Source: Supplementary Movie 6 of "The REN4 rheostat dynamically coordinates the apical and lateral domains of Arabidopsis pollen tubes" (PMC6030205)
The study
Pollen tubes are single cells that elongate at one end. The authors grow Arabidopsis pollen tubes in vitro and use mutants, tagged proteins, live imaging and modelling to ask how the apical and lateral domains of the plasma membrane are kept distinct during growth, and what part clathrin-mediated endocytosis plays.

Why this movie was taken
It follows the clathrin machinery in a pollen tube described as fast growing; a companion movie shows a slow-growing one. Green is CLC1-GFP, clathrin light chain 1, a subunit of the clathrin coat. One panel, one channel, one tube. The coloured arrows were added by the authors to point out CLC1-GFP particles; the meaning of the separate colours is not given. The supplement gives 16 frames over 1.6 s (about 0.1 s apart) for this pair of movies; the file repeats frames. No clock or scale bar is visible in the frames seen. The exact genetic background is not stated.

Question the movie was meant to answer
Where is CLC1-GFP in the tube during fast growth, and does its distribution change over this time, and how?

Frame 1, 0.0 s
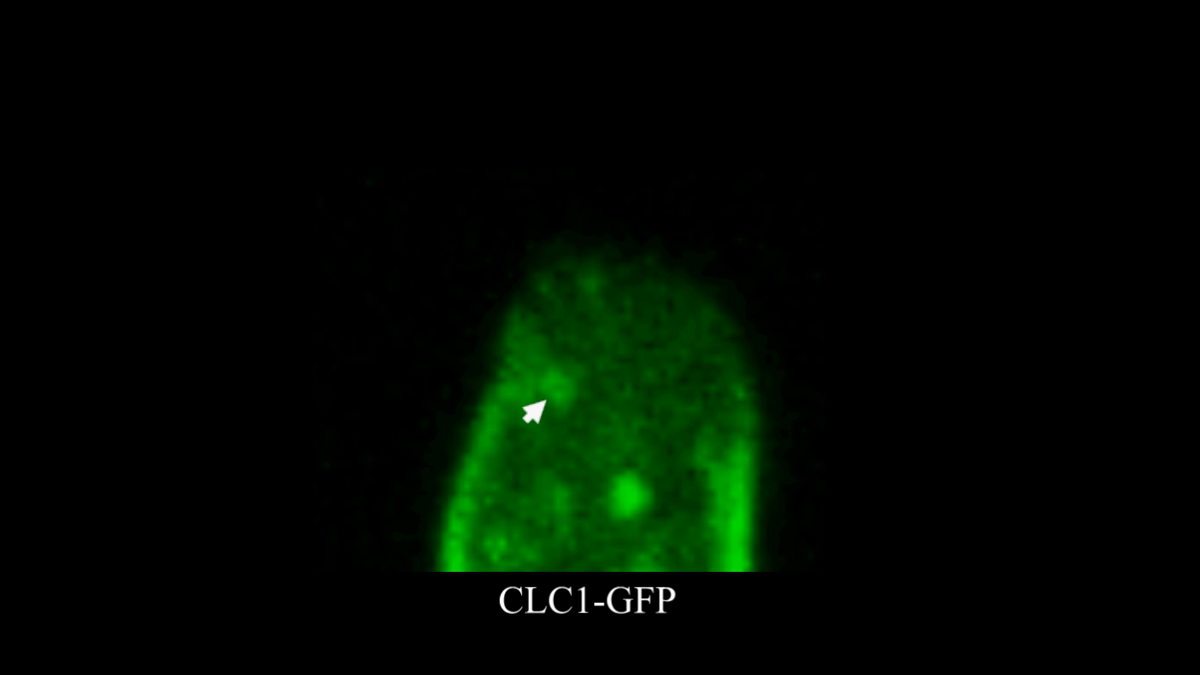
A pollen tube is a single cell that elongates only at its tip, where secretory vesicles deliver new wall material and membrane. In pollen tubes generally, secretion brings more membrane than the growing surface needs, so endocytosis retrieves the excess, along with proteins that would otherwise spread along the flanks. Clathrin coats drive much of this retrieval and also form on the trans-Golgi network (TGN), so CLC1-GFP can report plasma membrane coats, internal compartments and unassembled cytosolic clathrin. The experiment asks where this machinery sits during fast growth; 1.6 s is long enough to catch particle movement but probably too short for appreciable elongation.

At the start, clathrin is concentrated along both flanks, in bands that strengthen away from the tip, while the dome carries no continuous band, only diffuse signal and a few faint spots toward one side. This fits a lateral domain rich in coats bordering an apex poor in them, although signal at the membrane does not itself prove active uptake. The flanks differ: one band reaches further toward the tip, and just inside it lies the diffuse particle marked by the arrow. The large, bright body deeper in the cytoplasm is far too big for a single coated vesicle and is probably a TGN/early endosome or a cluster of them. One frame cannot show which way anything is moving.

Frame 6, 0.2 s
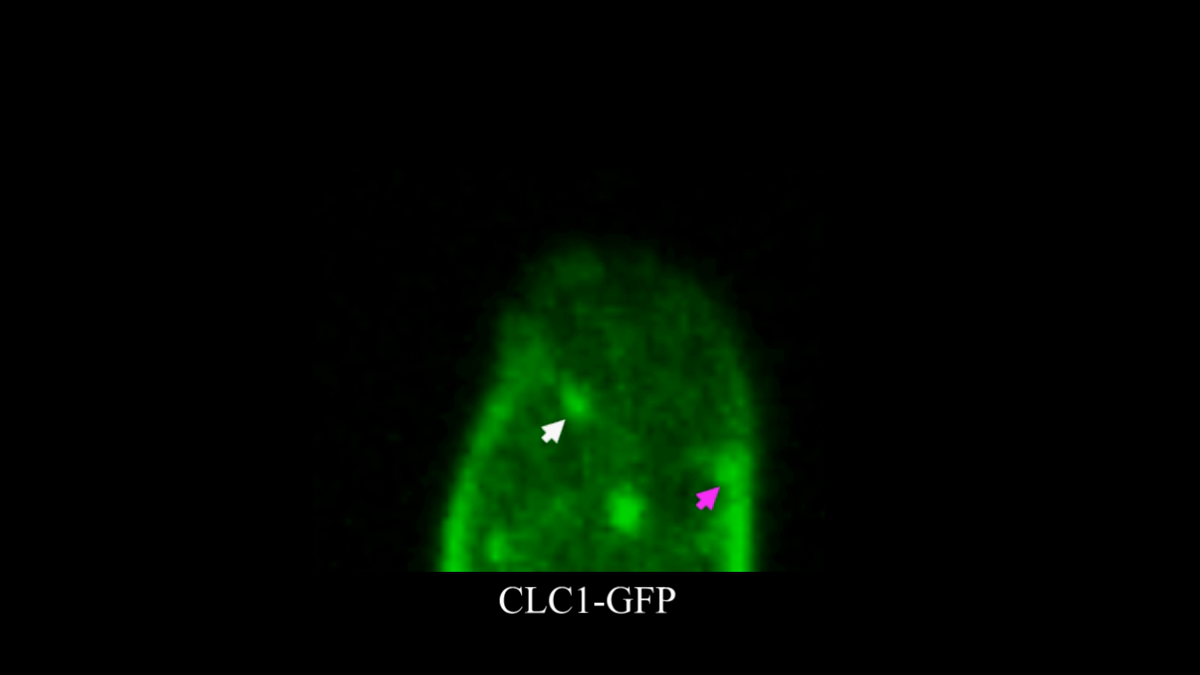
The tube is carrying clathrin-bearing compartments inward and back from the tip while the clathrin bands on its flanks stay in position. The marked particle moves steadily away from the flank toward the tube's centre and rearward, leaving a dim gap behind it, and becomes brighter and slightly elongated along its path, though entering focus could also sharpen it. The large internal body also shifts rearward at each step. Because the flank bands hold position, this is not drift of the whole tube.

If the tube is a typical 5–6 µm wide, the particle travels at roughly 2.5 µm/s and the large body at about half that, fast enough to suggest actin-myosin transport or the central, rearward arm of cytoplasmic streaming. The smaller particle could carry endocytosed membrane, but its release from the plasma membrane is not seen. Its visible clathrin does not decide the matter: in Arabidopsis hypocotyl cells, endocytic vesicles often keep their coats well after scission (PMC7012609), and a small TGN element would also carry clathrin.

The opposite flank's band loses part of its broad inner edge near its front, so some of that clathrin probably lay on compartments just beneath the membrane. The authors now mark clathrin still joined to this band near its forward end. The dome remains poor in clathrin.

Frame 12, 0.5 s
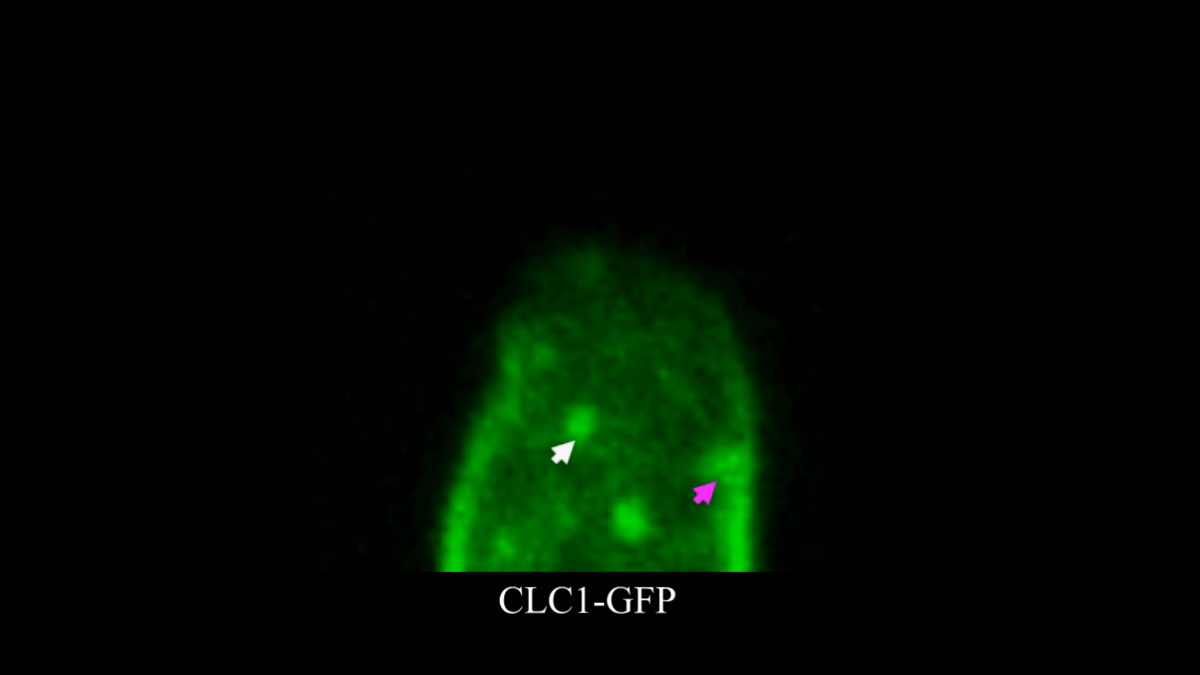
The small clathrin-bearing compartment makes one more quick step rearward, rounding up as it goes, and then slows sharply, while the large internal body also slows to its smallest step. Because both slow together, a brief lull in a shared flow or along linked actin tracks explains this at least as well as a motor pausing on one particle, and a shorter interval between these two images could look the same. The particle still moved two to three times faster than the large body during the quick step, so the flow is not uniform across the tube. The particle stays bright, so it has not visibly shed its clathrin. In plants that does not separate a TGN element from an endocytic vesicle, because uncoating can be delayed (PMC7012609).

On the opposite flank, the marked clathrin shifts slightly tipward and bulges further into the cytoplasm while remaining joined to the band. This could be coated membrane starting to leave, or an endosome lying against the cortex; no detachment is visible. A faint spot now stands apart just inside the other shoulder, but its origin is unclear. The flank-rich, dome-poor pattern persists.

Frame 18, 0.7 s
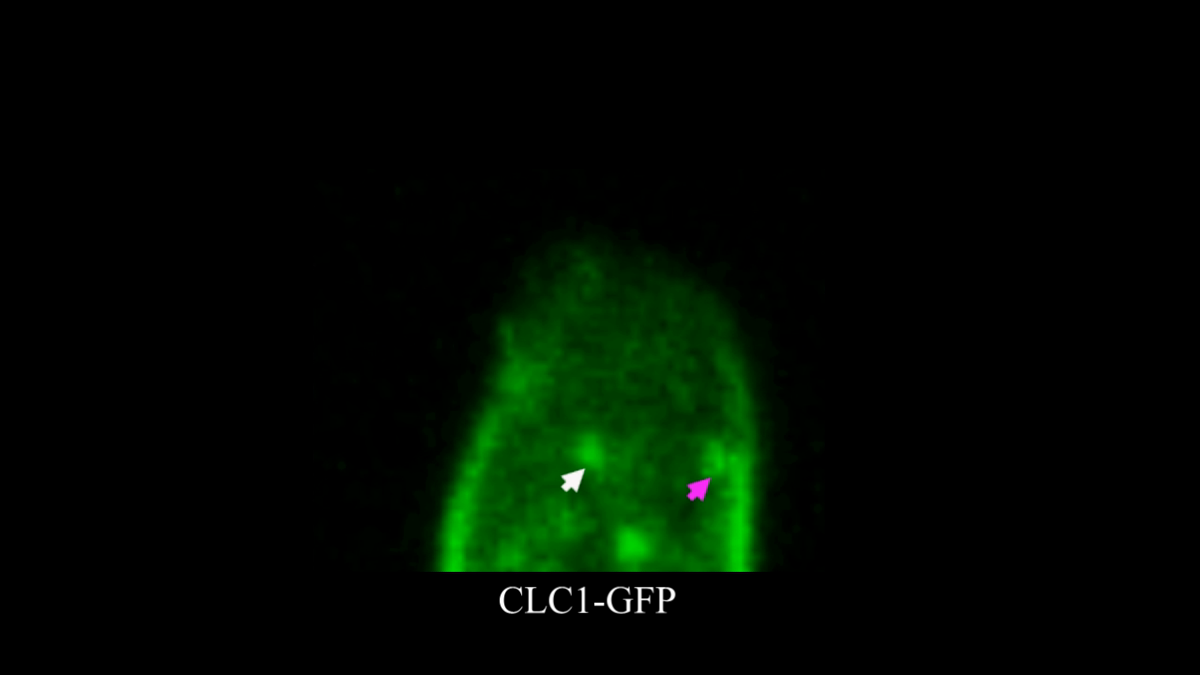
Clathrin-bearing material begins to separate from the flank: the marked bulge stays joined to the band at first, then moves inward in the last step, leaving a thin, only slightly dimmer line between them. This is what departure of an endocytic carrier could look like, but at this resolution an endosome or TGN element that had been lying against the cortex, or a connection slipping out of focus, would look the same. Its visible clathrin again suggests either a coat not yet shed or an endosome.

Deeper in, the smaller particle travels rearward again alongside the large body, and both take their longest step of this interval at its end. Having slowed together and now sped up together, they probably share transport, most likely actin-driven streaming. The particle dims slightly at the end, which may be defocus rather than uncoating.

At the other shoulder, the separate spot has given way to a diffuse patch against the flank. The dome remains clathrin-poor despite this traffic.

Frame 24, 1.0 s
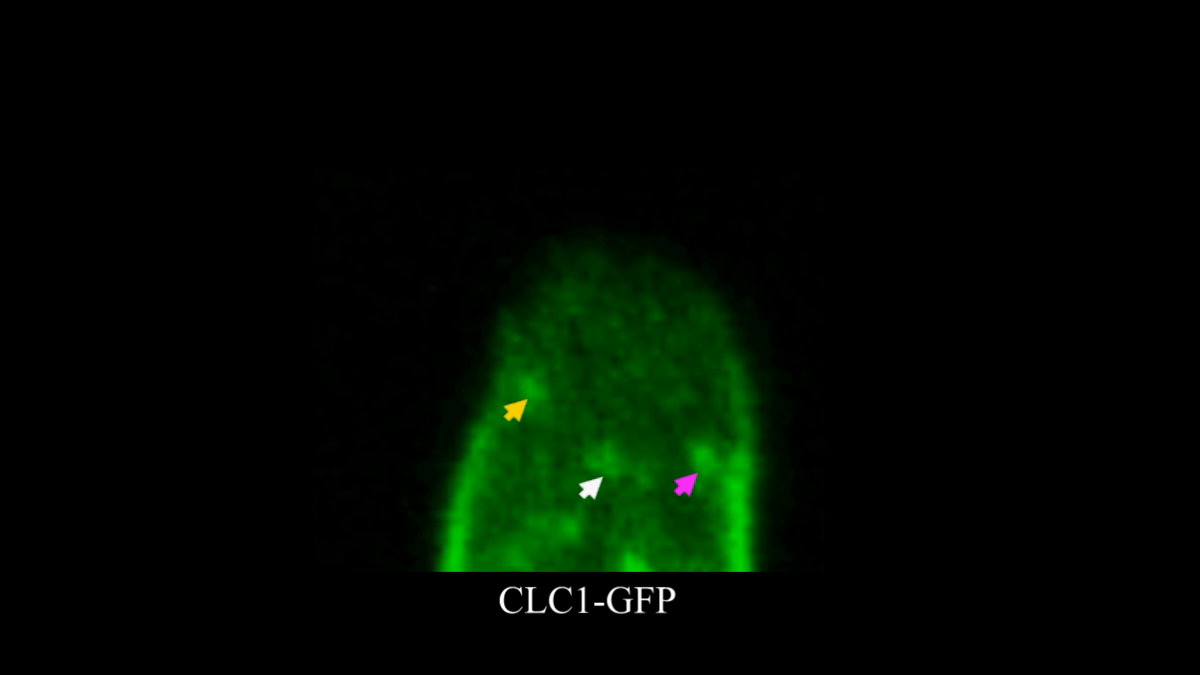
Clathrin-bearing material moves inward from both flanks. The bulge that had begun to separate continues toward the tube's centre with hardly any rearward travel, and the dim gap directly behind it widens and deepens. A weaker bridge still runs from its rear side back to the flank, so the separation is incomplete. The inward travel itself is hard to explain by focus alone, but an endosome leaving the cortex still fits as well as a fresh endocytic carrier. At the other shoulder, the diffuse patch condenses into a newly marked particle that moves inward and back while the flank beside it dims.

The first particle now drifts mostly inward while the large body moves straight rearward and partly leaves view, so their parallel motion, which I took as shared transport, did not last. Convergence from both sides fits the turn of the reverse-fountain streaming known in pollen tubes, from the cortex into the central rearward stream. The first particle also fades and spreads, through defocus, break-up or loss of clathrin. The flank bands and clathrin-poor dome persist.

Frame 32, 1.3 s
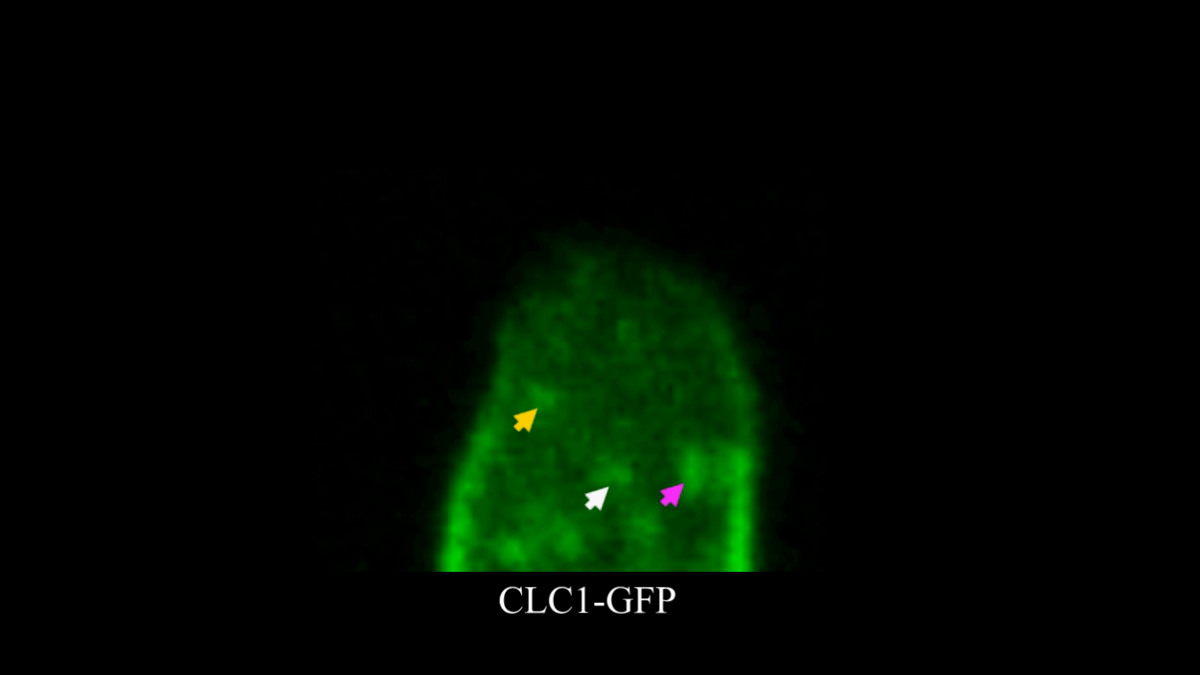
Clathrin-bearing material keeps moving inward from the flanks and begins to turn rearward, which strengthens the case for entry into the central return stream. The former bulge first travels further toward the tube's centre, with its bridge to the flank still strong, then heads rearward in the last step, stretching along the tube axis and dimming. The bridge fades in that step but does not vanish. It could be more clathrin-bearing material at the cortex or material passing through focus, not necessarily a second carrier leaving.

At the other shoulder, the newer particle barely moves, then steps inward and back while fading. The clathrin along that shoulder thins too, so the forward end of the band draws back by somewhat under 1 µm. The band further from the tip keeps its strength, so bleaching cannot explain this; loss of compartments lying along the cortex, coat disassembly or a local focus change could. The first particle lingers before drifting slowly rearward, becoming dim and spread out.

The large body has left view rearward, and a hazier compartment near the tube's centre now travels the same way at about 2–3 µm/s, the steadiest sign of a central return stream. The flanks stay rich in clathrin and the dome poor, although the boundary between them has shifted on one side.

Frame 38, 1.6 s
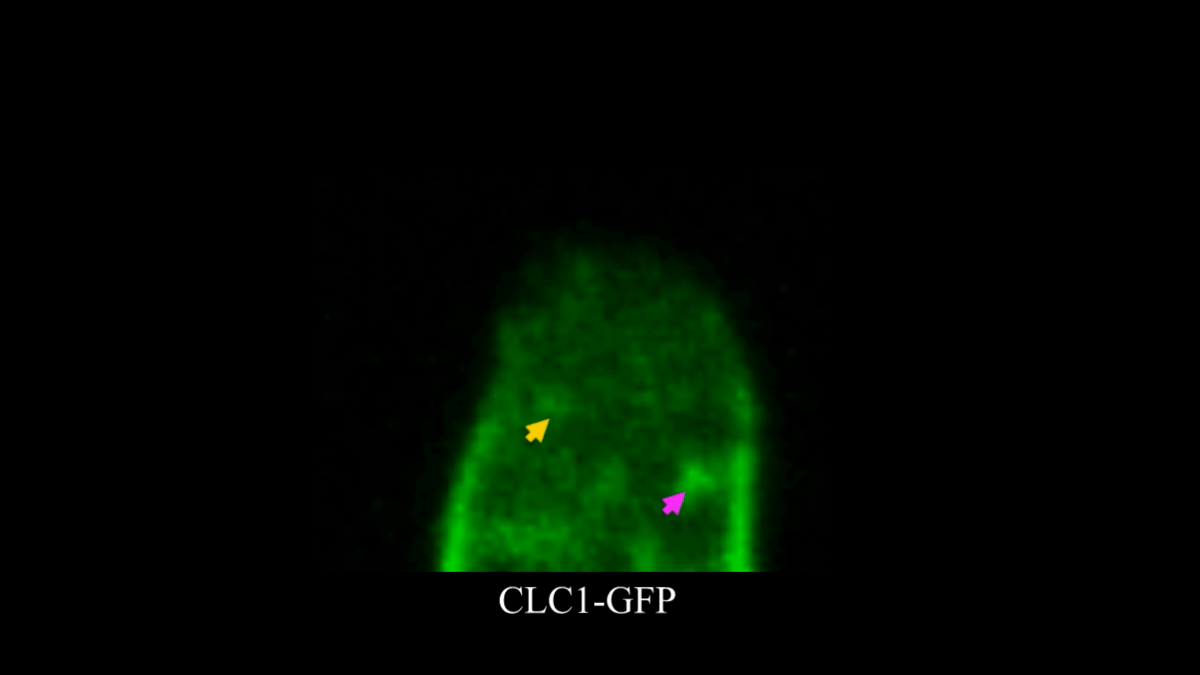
The marked clathrin-bearing compartments slow down and stop behaving alike, while the polar pattern of the membrane holds. The former bulge advances only slightly rearward and brightens again, so its earlier dimming was probably defocus rather than coat loss. Hazy signal still bridges it to the flank. My reading at 1.3 s that it was joining the return stream now looks premature, although the hazier compartment deeper in the tube does continue rearward without slowing.

The first particle disperses into a faint smear that barely moves, and the authors stop marking it; clathrin loss, break-up and defocus all remain possible. The particle from the other shoulder steps rearward, then slightly back toward the tip, and is hardly brighter than the cytosol.

Across the 1.6 s, clathrin stays concentrated along the flanks and scarce in the dome, while individual compartments move or fade inside. The bands themselves are not quite fixed: one has lost its forward end at the shoulder and ends about 1 µm further from the tip than at the start, and the other has narrowed along its inner edge. Clathrin therefore remains where lateral retrieval could limit membrane spread, but the movie does not measure uptake.

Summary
The pollen tube keeps its clathrin machinery polarized while clathrin-bearing compartments move rapidly inside. In pollen tubes generally, tip secretion adds excess membrane and endocytosis retrieves it. Here CLC1-GFP is concentrated along both flanks and scarce in the dome from 0.0 to 1.6 s, placing coats where they could limit the spread of membrane and proteins.

From 0.0 to 0.5 s, a particle near one shoulder moves inward and rearward at up to about 2.5–3 µm/s, then slows together with a larger body, probably TGN/early endosome. Both speed up again by 0.7 s; the particle fades by 1.3 s and is a smear at 1.6 s, while the large body leaves view by 1.3 s. On the opposite flank, a bulge at the band's front (0.5 s) begins to separate around 0.7 s and moves inward, but weaker signal links it to the flank throughout. A third, weaker particle moves inward from the first shoulder after about 1.0 s, and the band there loses its forward end. A hazier central compartment moves steadily rearward from about 1.0 s. Actin-driven streaming probably contributes, but paths and speeds differ.

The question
CLC1-GFP lies mainly along the lateral cortex, more strongly away from the tip, with weak diffuse signal in the dome and discrete signal on internal compartments. The flank-rich, dome-poor pattern does not change over 1.6 s: the dome's signal stays level and the bands away from the tip keep their strength. Within it, clathrin shifts locally. Marked particles move inward (0.0 to 0.7 s, and more clearly from both flanks at 0.7 to 1.3 s), one band's front draws back about 1 µm, mostly at 0.9 to 1.3 s, and the other band narrows.

The movie answers location clearly for this tube and focal plane, but change only partly. It is too short to show growth and does not measure uptake. The authors present the arrowed particles as internalized from the plasma membrane; the first is already inside when filming starts, and no clean scission is seen. In the companion slow-growing tube clathrin reaches around the dome, nearly as strong there as on the flanks. In the study's longer movie of one tube, the dome loses clathrin as growth speeds up and regains it as growth stops. Both support a link with growth rate, but replicates would be needed.

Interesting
First, the clearest separation begins at the front of one flank band (0.5 to 0.7 s), and other particles move inward near the opposite shoulder. The domain boundary could be a preferred retrieval site. Confidence is low: there are few events, and endosomes leaving the cortex fit too. Retained clathrin cannot tell these apart, because plant vesicles can uncoat late (PMC7012609). Mapping many departures with CLC1, a dynamin-related protein and a TGN marker would test it.

Second, the band on the bulge's side loses about a third of its width over the movie, starting near its front by 0.2 s, so part of it may be cortical endosomes rather than membrane coats. Confidence is low to moderate, because a focus shift could thin it. Fast volumetric imaging with plasma membrane, AP-2 and TGN markers would separate the two.

Third, the band's bright front lies further back on one flank than the other, and the difference shrinks as the forward one draws back. This could reflect uneven retrieval linked to steering, or only a cluster of compartments passing along one shoulder. Confidence is low, since an oblique optical section could also produce the asymmetry. Three-dimensional imaging through deliberate turns would show whether it predicts direction.

